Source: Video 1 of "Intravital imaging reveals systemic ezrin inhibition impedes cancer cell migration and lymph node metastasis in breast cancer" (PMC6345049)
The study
The authors ask whether ezrin, a protein linking the actin cytoskeleton to the plasma membrane, matters for breast cancer cell movement and spread. They use patient tumour samples, cultured cells, imaging in live mice and a small-molecule ezrin inhibitor (NSC668394).

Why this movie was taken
It records how the cells used in the mouse work behave in culture. They are GFP-EO771 LMV, a lung-metastatic variant of the mouse mammary carcinoma line EO771, expressing GFP (green, fills the cell). They were seeded sparsely on collagen-coated slides and filmed on a spinning-disk confocal with a 10x objective at 37 °C. The caption names no drug and a separate movie shows inhibitor treatment, so these are presumably untreated or control cells. Single panel, 101 frames; the printed clock runs from 00:00:00 to 08:20:04, about 5 min per frame if read as h:min:s (the methods state 10 min intervals for 15 h). Scale bar 50 µm.

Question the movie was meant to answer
What shapes do these cells take in culture, and how, if at all, do they move over time?

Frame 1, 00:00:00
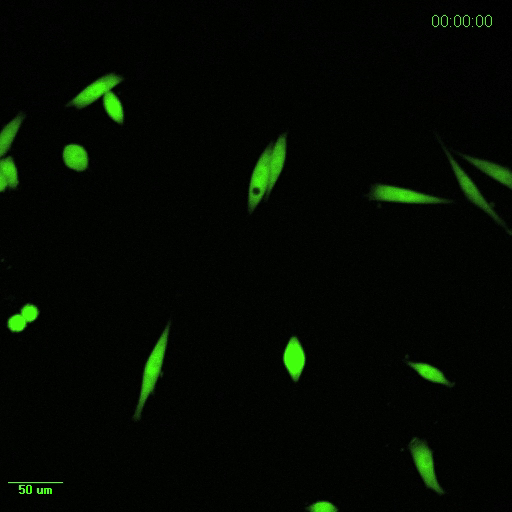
These mouse mammary carcinoma cells have adopted a mostly mesenchymal-like form, lying singly or in small contacts on collagen. Many are spindles, the longest nearly 100 µm from tip to tip. Cytoplasmic GFP reports cell body shape and thickness, but not actin, adhesions or ezrin, and very thin lamellae may be too dim to see.

In migrating cells generally, actin polymerisation pushes the front forward, integrins grip the collagen, and myosin contraction pulls in the rear. Ezrin, when active, tethers cortical actin to the membrane and can influence protrusion and adhesion turnover. This movie probes the baseline: whether these elongated cells travel, and whether their shape predicts direction.

Several cells already look polarised. One has a broad, ragged end opposite a long taper, which suggests a leading edge and a trailing tail, though a still cannot prove direction. Others taper at both ends, with no obvious front. A compact, bright, lens-shaped cell is probably thicker and less spread, perhaps retracting or approaching division. Two touching spheres, each about 16 µm across, could be new daughters or poorly attached cells. A round GFP-free spot within one spindle is probably a vacuole. Motion remains to be shown.

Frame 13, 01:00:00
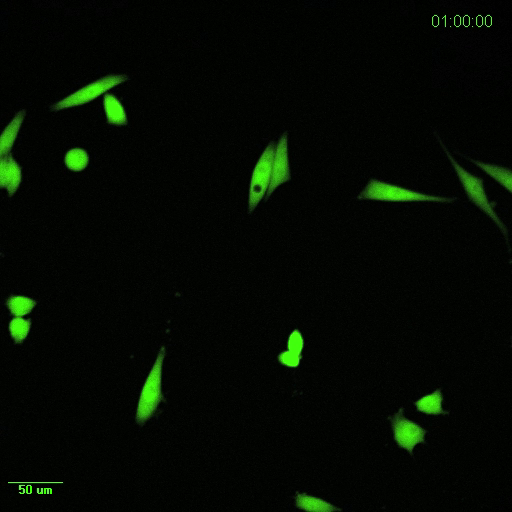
The lens-shaped cell was entering mitosis. It let go of the collagen and rounded by 10 min, split into two touching spheres by 30 min, and its daughters began respreading within about 10 min more. Rounding generally reflects adhesion loss and cortical tension, with ezrin-family linkers helping stiffen the cortex. The earlier pair of spheres matches these daughters in size and is now spreading, so they were probably newly divided rather than poorly attached. Another cell has rounded but remains undivided.

Two lower-right cells travel roughly 25–35 µm, apparently by different routes. The larger fans out its ragged broad end and moves that way, then pulls in its tail between 50 and 60 min, so here shape did predict direction. The smaller grows a side protrusion, reorients along it, contracts nearly round and respreads.

Elsewhere, a wedge-shaped cell's broad end advances while its tail stays anchored. The long lower-left spindle abruptly retracts one tip, leaving specks that are probably membrane remnants, then partly re-elongates.

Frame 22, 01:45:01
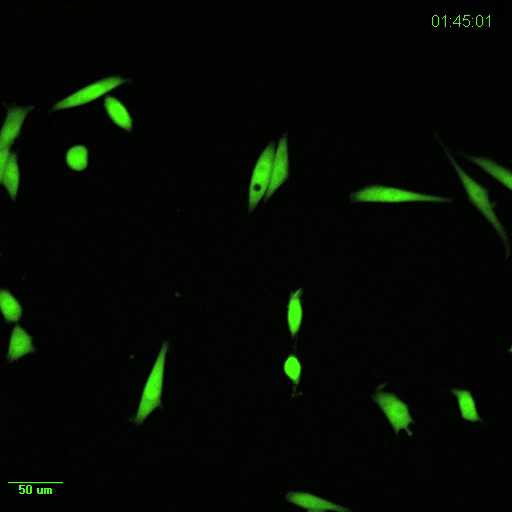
The daughters of the central division move apart while respreading, so leaving mitosis leads into locomotion. After touching at 01:00, they are nearly 50 µm apart, centre to centre, by 01:45. The upper one elongates behind a forked front and travels about 27 µm; the lower one rounds up again before retreating more slowly. The faint strand between them is probably a stretched intercellular bridge or a retraction fibre. The left-hand pair also separates, supporting its reading as recent daughters.

The two lower-right cells head in opposite directions, by roughly 25 and 33 µm. The larger leads with its ragged end, draws out a tail, then retracts it. The smaller again cycles through protrusion, compaction and re-elongation. Contact repulsion is possible but unproven.

The rounded cell stays undivided for at least 45 min and is only slightly deformed at the end, so mitosis remains unconfirmed. The paired central spindles barely move, showing that elongation alone does not predict travel.

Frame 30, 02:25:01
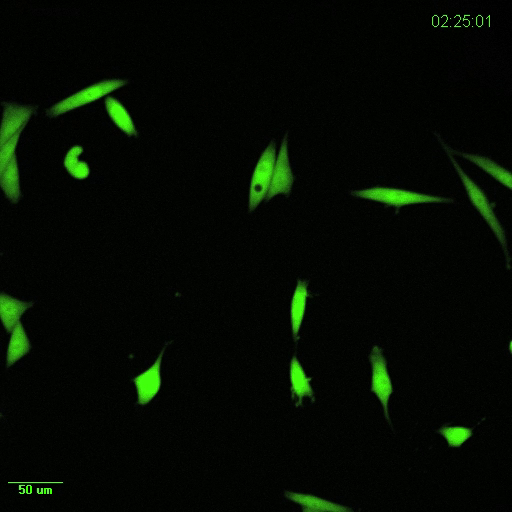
The long-rounded cell now leaves its sphere and seems to attempt division, after staying spherical for about 75 min; the first dividing cell stayed fully round for only about 15. Its lobes come and go: it indents from one side by 01:50, is irregular with several lobes at 01:55, two-lobed at 02:00, three-lobed at 02:05 and 02:15, and ends as a C-shape with its parts still joined. Shifting lobes fit an unstable cortex around a one-sided or faltering furrow. In other dividing cells, unequal pressure between the two halves can destabilise the furrow and make cytokinesis fail (PMC8065111). The delay suggests trouble earlier in mitosis, but that is a guess, and blebbing before death remains possible without a DNA marker.

The central daughters have polarised oppositely, with ragged fronts facing away from each other and a faint strand still between them. The lower one has respread and advances about 12 µm.

The two lower-right cells each travel roughly 30 µm, still diverging. The larger withdraws its rear projections and draws out a thin tail; the smaller compacts by 02:00, then re-elongates at a new angle, trailing a probable retraction fibre.

Polarity elsewhere is labile: the right-hand blunt-fronted cell becomes bipolar with a side protrusion, and the lower-left spindle pulls in its broad end late, probably by actomyosin contraction.

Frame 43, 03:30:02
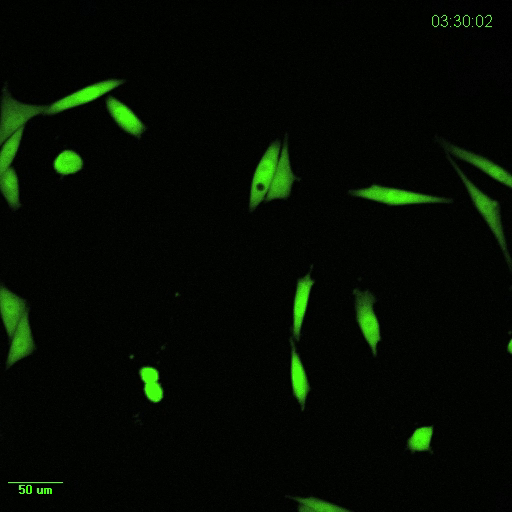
The long-rounded cell has reversed its cleavage: its C-shaped lobes merge by 03:00 into one sphere, which then flattens slightly and shows no split through 03:30. Furrow regression, which would leave a binucleate cell, is the likely explanation, although unstable cortical contraction without chromosome segregation could look similar.

The lower-left spindle has entered mitosis, so the late retraction I attributed simply to contraction was probably pre-mitotic. It withdraws its tail, becomes spherical by 02:45 and is two-lobed by 03:00. Its lobes look irregular at 03:10, perhaps blebbing, and are compact but still touching by 03:30.

The larger lower-right cell is the clearest persistent migrator, moving about 50 µm behind its broad, ragged front. Its rear stays anchored while the tail stretches, then retracts mostly between 03:10 and 03:20, suggesting that adhesion release lags protrusion. The smaller travels about 30 µm through repeated elongation and compaction.

The central daughters stall: the lower loses its ragged front and becomes bipolar, and their facing tips extend until they nearly touch. Post-mitotic polarity was therefore transient.

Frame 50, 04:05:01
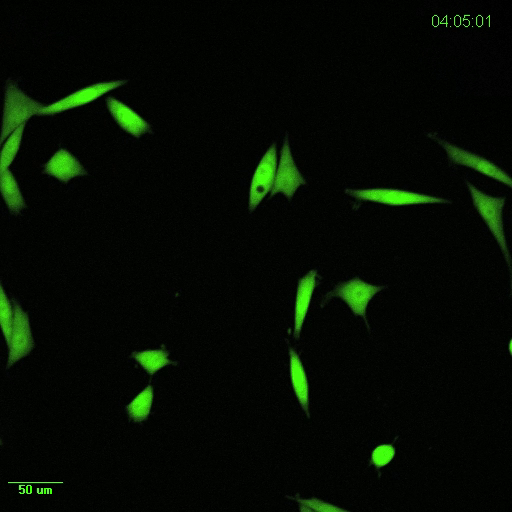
The long-rounded cell has left its rounded state without dividing. It puts out small points and flattens into a single polygon about 40 µm across, so it has regained adhesion. This argues against death and fits failed cytokinesis, although nuclear number remains unseen.

The lower-left division, by contrast, completes: the lobes stay together until about 03:50, then flatten and move to about 43 µm apart, centre to centre, by 04:05. A fine strand between them is probably a bridge or retraction fibre. They lie along the mother's former long axis, as in other cultured cells whose daughters respread along retraction fibres into the mother's old footprint (PMC7614879).

The larger lower-right cell advances about 27 µm, but its ragged front splits into two lateral arms while the tail thins. Competing protrusions have probably blurred its polarity, perhaps before a turn. The smaller travels roughly 37 µm: it compacts, spreads from two opposite ends by 03:50, then rounds with fine processes. Another contraction cycle seems likely, but mitotic entry is possible.

A right-hand spindle retracts its long upper process by roughly 30 µm, leaving a blunt two-cornered end. The central daughters remain stalled.

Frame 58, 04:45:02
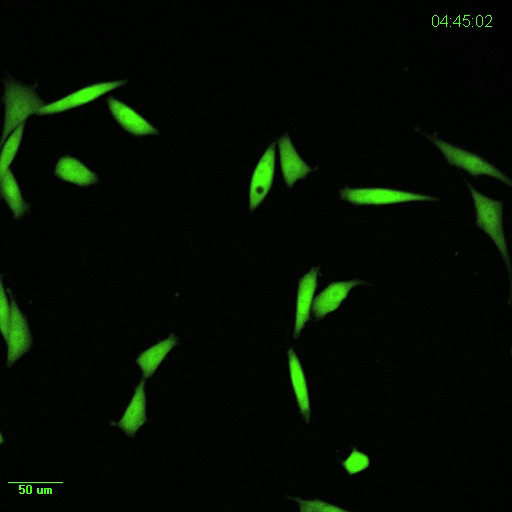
The larger lower-right cell has resolved its competing protrusions and turned. Its arm facing the upper central daughter becomes the front, its opposite arm becomes the new tail, and its old tail shortens and is absorbed by 04:40. The body shifts about 11 µm before its front meets that daughter around 04:25, then about another 11 µm as the front blunts alongside it without obvious overlap. Contact therefore does not stop the body at once; it may limit protrusion, but no repulsion is visible yet.

The smaller migrator becomes angular within 5–15 min and moves roughly 25 µm while still compact, so its rounding was probably another contraction cycle rather than mitosis.

The lower-left daughters elongate in opposite directions, their narrow facing tips still nearly joined, repeating the first pair's early post-mitotic polarity. The cell whose division probably failed becomes a short, tapered shape and shifts about 10 µm, showing that it can repolarise as one cell. The horizontal right-hand spindle also moves about 12 µm, partly because its tail shortens while its front edges forward.

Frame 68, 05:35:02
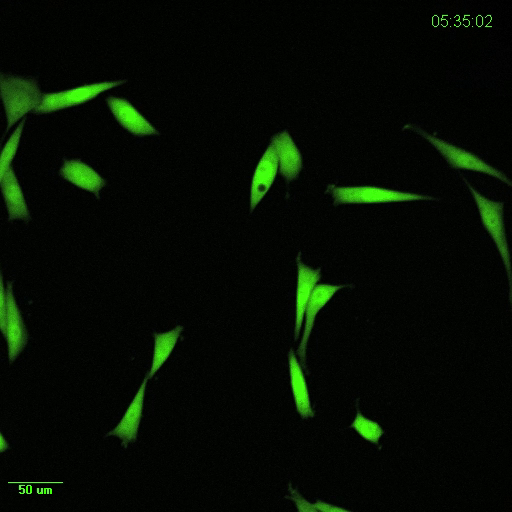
The larger lower-right migrator now uses contact with the upper central daughter as a path. From its blunted contact side it sends a thin, faint lamella along that cell's flank by 04:55. By 05:35 this has become a process roughly 50 µm long, reaching beside the lower daughter. The opposite tail tip pulls in about 15 µm, while the body moves only about 10 µm, so protrusion outpaces body translocation. My suggestion that contact limited protrusion now looks too simple: contact probably redirected it, though chance alignment remains possible.

The upper central daughter widens its far end into a forked front from about 05:10, partly recovering its post-mitotic polarity.

The smaller migrator travels about 32 µm through another cycle, elongating by 05:10, compacting by 05:25 and re-elongating at a new angle.

The lower-left daughters lengthen with ragged fronts facing apart, their tips still almost joined. The vacuolated spindle's neighbour retracts its lateral corner between 05:25 and 05:35 and tucks against it, probably by contraction after local adhesion release.

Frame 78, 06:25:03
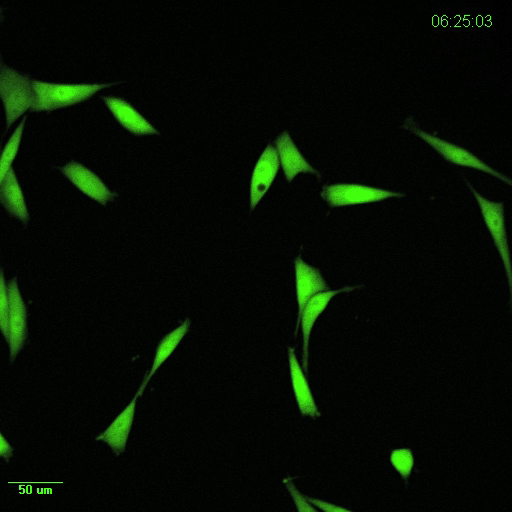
The smaller lower-right migrator is still the most motile cell, covering about 44 µm, and it now shows how. By 05:45 it has pulled in its rear points and rounded its body behind a narrow process pointing the way it is going. That process forks at its tip around 06:00, the body is drawn into a spindle behind it, and the cell is compact again by 06:25. The process probably grips the collagen while myosin pulls the body forward.

The larger migrator holds still until about 06:00. Its body then creeps roughly 9 µm toward the long process, whose tip stays beside the lower daughter. Meanwhile its opposite tail stays stretched out, its tip wavering and ending about 9 µm farther out. Opposing adhesions probably hold the cell in tension, so for now contact is a clearer guide for protrusion than for travel.

The horizontal spindle retracts its tail about 30 µm, mostly after 06:00, while its front advances only about 5 µm. The vacuolated cell's neighbour re-extends a corner after 06:15, reaching almost to the horizontal spindle's front. The lower-left daughters move slightly farther apart, with their tails now overlapping.

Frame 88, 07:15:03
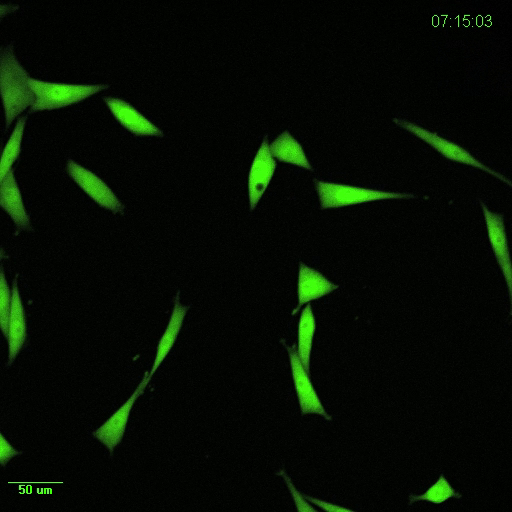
The larger migrator now lets go of its rear. Its tail thins through 06:50 and is gone by 06:55, the rear tip snapping in by roughly 40 µm within a single 5-min step. The body, already creeping along the process, gains about 7 µm before this release and about 15 µm more by 07:15, fastest after 07:05, while the contact end beside the lower daughter barely advances. Because the body speeds up gradually rather than jumping with the tail, the rear adhesions were probably acting as a brake and myosin contraction did most of the pulling. Travel now follows the earlier process, though contact guidance remains unproven.

The upper central daughter extends a corner from about 06:45, then spreads toward the space as the migrator leaves and shortens its thin tail, becoming triangular.

The smaller migrator covers about 43 µm, roughly 30 of them by 06:50 while compact and without a visible long process. It slows as it puts out points and spreads. A pulling process is thus not always needed, unless a lamella is too dim to see.

The vacuolated cell's neighbour again pulls in its corner and becomes wedge-shaped.

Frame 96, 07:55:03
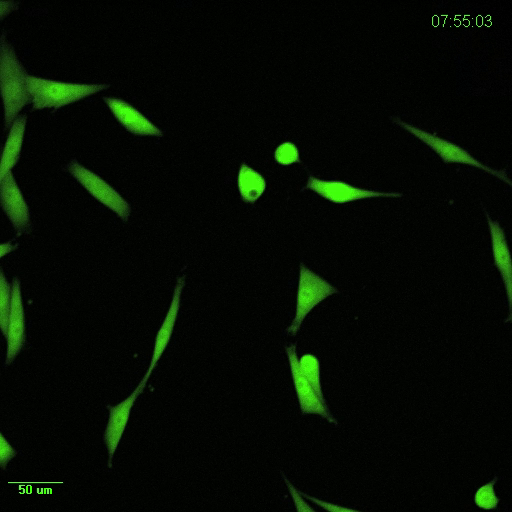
Three neighbouring cells lose spread area in quick succession, probably through adhesion release and cortical contraction. The vacuolated spindle and its wedge-shaped neighbour largely hold their shapes through 07:40. By 07:45 the spindle's upper end has recoiled, shortening it from about 60 to 40 µm, and their contact has parted, so that contact may have been under tension. The neighbour still reaches the horizontal spindle's front by a faint strand; it contracts at 07:50 and is a sphere about 20 µm across by 07:55. Mitotic entry is likely for the neighbour and possible for the vacuolated cell, but no division is visible. The horizontal spindle loses its broad front and thickens mid-body. Cells elsewhere stay spread, arguing against a general insult.

The larger migrator frees itself from the upper central daughter. Its rear blunts by 07:40, leaving a thin strand, then withdraws almost 50 µm in all as the body slides along the lower daughter, strengthening the case for contact guidance. The upper daughter extends a corner after it. Its rounded rear suggests contraction, perhaps early mitotic rounding.

The smaller migrator compacts by 07:30 and travels about 44 µm, again without a visible long process. The lower-left daughters narrow their ragged fronts.

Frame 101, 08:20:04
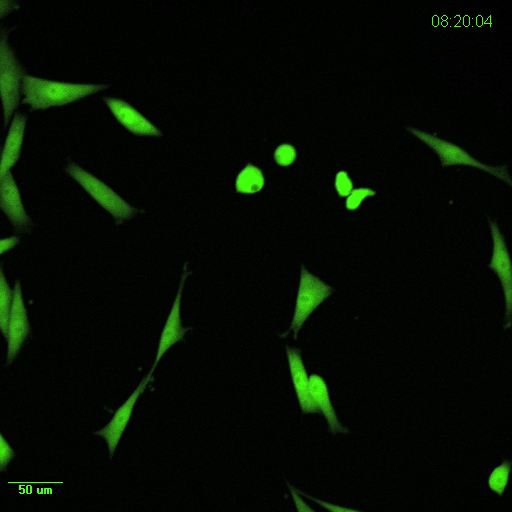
The horizontal spindle was preparing to divide, so the thickening I described last time was pre-mitotic. It pulls in its front and much of its tail by 08:10, indents at 08:15 and is two touching lobes by 08:20. One lobe still carries the tail stub, so cleavage began before rounding was complete. The vacuolated cell rounds up further, keeping its vacuole, while its neighbour stays spherical but undivided. Mitosis is now likelier in both; their near-synchrony may reflect shared ancestry.

The larger migrator's rounded rear slides about 20 µm along the lower daughter and its front advances about 13 µm, so contraction explains that rear better than my suggestion of mitosis. The smaller migrator moves about 20 µm, still compact. The lower-left daughters each sprout a side arm while their tips remain almost joined.

Across the movie, elongated shape is common but long travel is not. The smaller migrator is fast but wandering, covering more than 400 µm of path to end about 115 µm from its start. The larger runs almost straight until it meets another cell, and mitosis repeatedly interrupts spreading.

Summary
These carcinoma cells alternate between gripping the collagen, moving and dividing. GFP reports cell shape only; actin, adhesion and myosin roles are inferred from other migrating cells. Most cells are spindles or tapered forms that reshape their ends while shifting little, or at most some tens of µm over the movie.

Two lower-right cells migrate far, in different styles. The larger moves almost straight behind a ragged front until about 04:05 (about 170 µm), turns and meets the upper central daughter around 04:25. It then extends a process, creeps along it, releases its tail by 06:55 and slides along the lower daughter. The smaller repeatedly elongates and compacts. It is fast but wandering: up to about 48 µm in 40 min by the printed clock, and over 400 µm of path, yet only about 115 µm from its start at the end.

Mitosis interrupts spreading. The central cell divides by 00:30 and the lower-left cell between 02:45 and 04:05; both daughter pairs respread facing apart. A left-hand cell stays round for about 75 min, furrows by 02:25, reverses by 03:00, respreads and is a long spindle by 08:20. From 07:45 three neighbours shrink or round, and the horizontal spindle is two-lobed by 08:20.

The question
The movie answers partly. It clearly shows mostly elongated, mesenchymal-like shapes (00:00, 04:45), with polygons, compact forms and spheres, many of the spheres linked to division (00:10–00:30, 02:45–03:00, 08:20). It also shows individual movement through protrusion, body translocation and rear retraction (03:10–03:20, 05:35–07:15), plus compact travel (06:25–07:55).

Motility is uneven: few cells travel far, and spindle shape alone does not predict travel. A broad, ragged front often marks direction, but polarity can stall or switch (04:05–04:45). The movie cannot show ezrin's role, and a single field gives no population rates. If frames were 10 min apart, as the methods state, speeds would halve.

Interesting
1. A left-hand cell stays spherical for about 75 min, against 10–15 in the two cells that divide cleanly, then makes shifting lobes, re-merges and respreads as one elongated cell (01:55–02:25, 03:00, 08:20). Failed cytokinesis could make it binucleate and genetically unstable. I am moderately confident about furrow regression, but not about nuclear number. A histone or DNA marker with a membrane reporter would test this.

2. The smaller migrator often travels while compact, without a visible long process (06:25–06:50, 07:30–07:55). It may use contraction-driven, weakly adherent movement. The compact travel is clear, but the mechanism is uncertain because a thin lamella could be too dim. High-magnification imaging of F-actin, myosin and paxillin, with ROCK or Arp2/3 inhibition, would separate these modes.

3. Two daughter pairs polarise in opposite directions with facing tips close or joined (02:25, 04:45), roughly along the mother's long axis; the lower-left tips remain close at 08:20. A lingering bridge could orient early migration, or the mother's retraction fibres could, since these guide respreading in other cells (PMC7614879). The pattern is clear, its cause uncertain. Midbody and membrane markers, then laser cutting of the strand or fibres, would separate the two.

